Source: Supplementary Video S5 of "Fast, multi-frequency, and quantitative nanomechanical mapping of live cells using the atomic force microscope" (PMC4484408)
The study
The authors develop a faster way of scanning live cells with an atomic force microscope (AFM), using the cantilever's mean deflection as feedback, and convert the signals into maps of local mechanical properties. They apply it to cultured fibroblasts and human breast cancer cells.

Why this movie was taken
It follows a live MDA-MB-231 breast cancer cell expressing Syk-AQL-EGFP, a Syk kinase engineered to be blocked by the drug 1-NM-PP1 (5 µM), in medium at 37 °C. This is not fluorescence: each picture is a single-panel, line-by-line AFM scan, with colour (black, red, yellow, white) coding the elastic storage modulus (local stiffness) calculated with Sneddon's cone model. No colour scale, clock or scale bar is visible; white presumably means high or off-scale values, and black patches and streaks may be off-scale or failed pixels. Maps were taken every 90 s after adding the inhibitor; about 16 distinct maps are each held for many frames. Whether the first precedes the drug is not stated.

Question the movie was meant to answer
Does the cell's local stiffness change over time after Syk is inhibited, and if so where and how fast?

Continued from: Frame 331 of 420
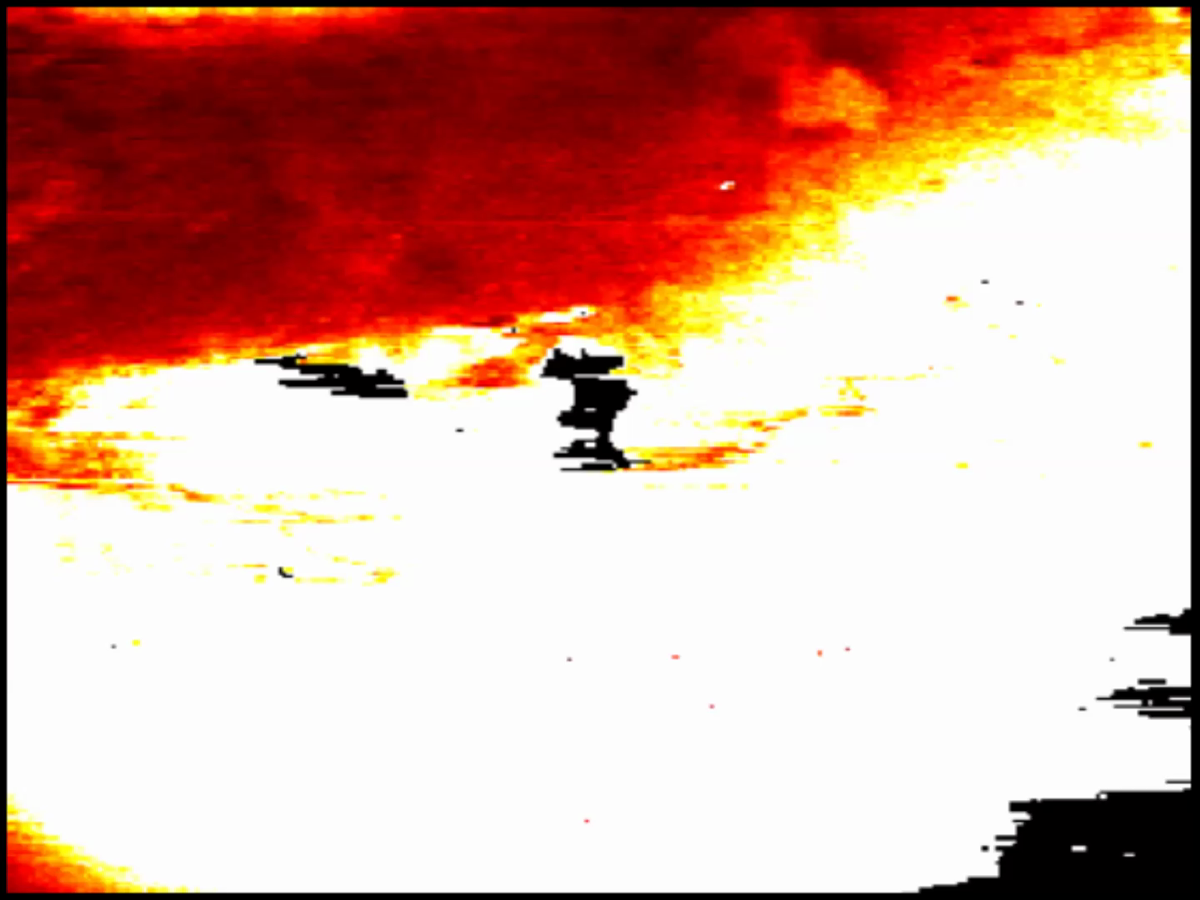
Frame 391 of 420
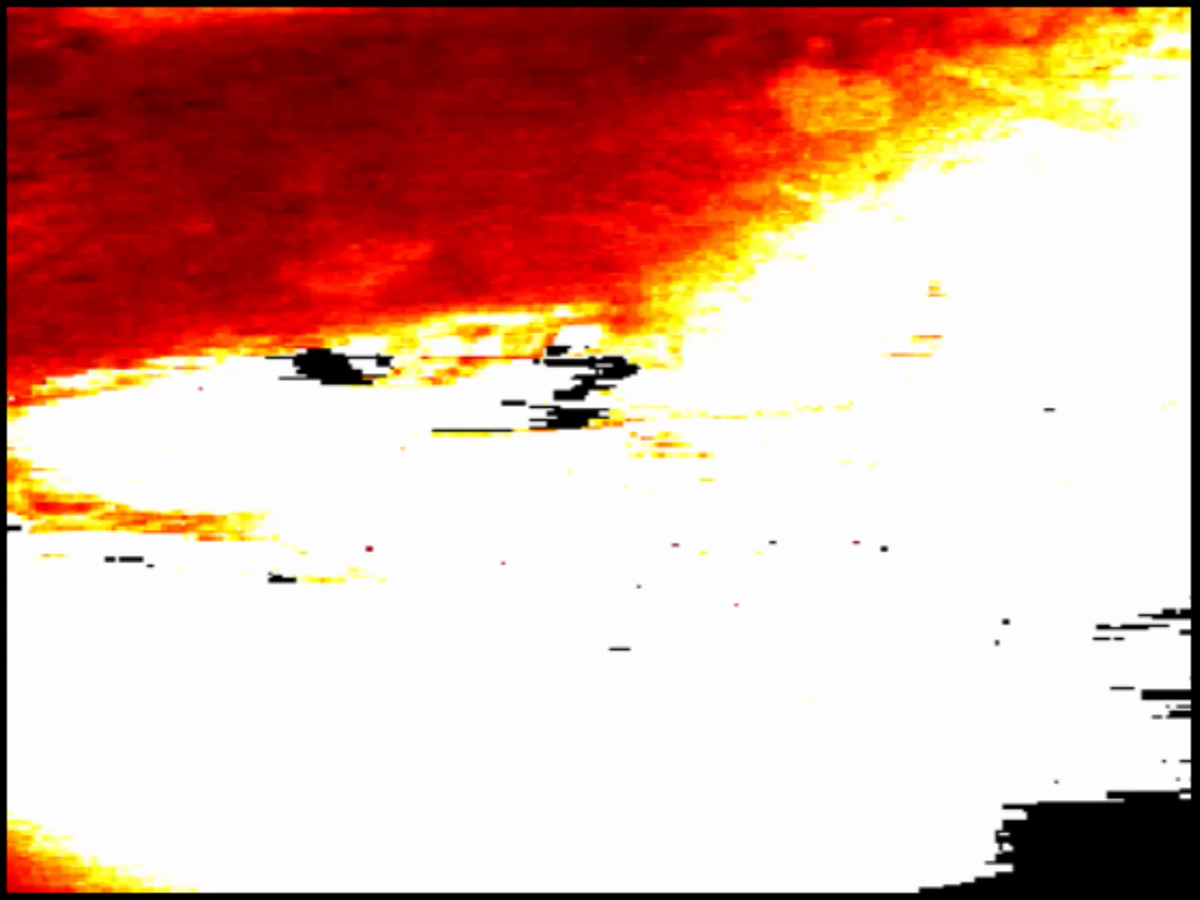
The cell is settling into a new shape, with its body held nearly steady while the torn lamella outside it is slowly lost. The lower body edge barely moves over two more maps, to about 19.5 min. The off-scale boundary still creeps inward along the oblique edge, but the loss-modulus and indentation maps show most of that lamella still on the dish, with its outer margin almost still. The narrower stiffness gradient there therefore does not mean that the lamella has gone; it is too thin or stiff for this scale to resolve. Intermediate values that briefly appear as streaks outside the body in the first map lie partly on this attached sheet, so they could be lamella reading just below the top of the scale, with some tip drag; they are not renewed spreading.

On the torn side, the ragged remnant narrows to a strand and surviving lamella falls to under a third of the lower off-scale zone. The tab loses its soft core and becomes a patchy stiff fringe, which favours a collapsed membrane flap over an inflated bleb.

Inside the body, the deeper stiff patch persists and a fainter one stands out behind the lower edge, possibly local actin condensation. The interior reads slightly stiffer and the far-side stiff zone fades a little further. Most of the interior remains far softer than the periphery, so the lasting change is still mainly peripheral.

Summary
The cell's local stiffness mainly reflects its tensed actomyosin cortex, held spread by adhesions; in other work on breast cancer cells, Syk acts on both through targets such as cortactin and ezrin (PMC5376343). Times assume 90 s per map over 14 maps from the first, probably pre-drug, map; the delay around drug addition is not shown. At the start the cell is soft, with separate stiff patches along its edge (frame 1). Its margin then retracts, and by about 4.5 min a broad stiff belt forms, with a weaker rise in the inner cytoplasm (frame 91). Readings peak at about 6 min (frame 121) and ease to 10.5 min (frame 211), while folds pull inward from an outer margin that now stays put, leaving a very thin lamella that reads off-scale. At about 13.5 min a hole opens between body and rim on the lower side (frame 271). The rim then breaks and this lamella is slowly lost, while the oblique lamella mostly stays attached to 19.5 min (frame 391). Altered tension and adhesion may drive this, but thinning over the rigid dish could mimic stiffening.

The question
The movie answers this partly. Apparent stiffness does change, most in the peripheral belt, with a smaller change in the interior. It begins by the second or third map, is strong by frame 91 and peaks at frame 121, so it takes minutes. It is not a steady rise: it eases by frame 211, then the belt thins and tears by frame 271, while the cytoplasm behind the oblique edge stiffens further to frame 391. The off-scale zone is not all bare dish, so its advance overstates cell retraction; the loss-modulus and indentation maps of the same scans show where cell remains. Syk inhibition is not established as the cause, because there is one cell, probably one baseline map, apparently different measuring conditions in that map, and no untreated control. Thin-layer effects, tip damage and the missing colour scale also prevent firm claims about intrinsic stiffness.

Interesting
1. The body and folds draw inward while the outer margin holds, until the sheet between them tears on one side only (frames 211–331). The separation and hole are clear in the companion maps; whether contraction or the tip tore the sheet is not. Image a paxillin reporter with actin, vary tip force, and include unscanned cells.

2. Soft islands persist for minutes inside the stiff belt (frames 91–211) and lie on ridges in the deflection map, so they are probably thicker folds, where the tip feels less dish. I am fairly sure they belong to the cell, less sure what fills them. Compare AFM height with live actin and membrane images.

3. A deeper stiff patch appears by frame 241 and persists (frame 391), near where a soft island lay at frame 211. It also stands out in the oscillation-amplitude map. Actin may have condensed there, or the cell thinned over the dish. I am fairly confident it is real, but not that the two are the same structure. Test with height maps, thin-layer-corrected modulus and actin or myosin imaging, comparing drug, vehicle, and cells whose Syk resists 1-NM-PP1.

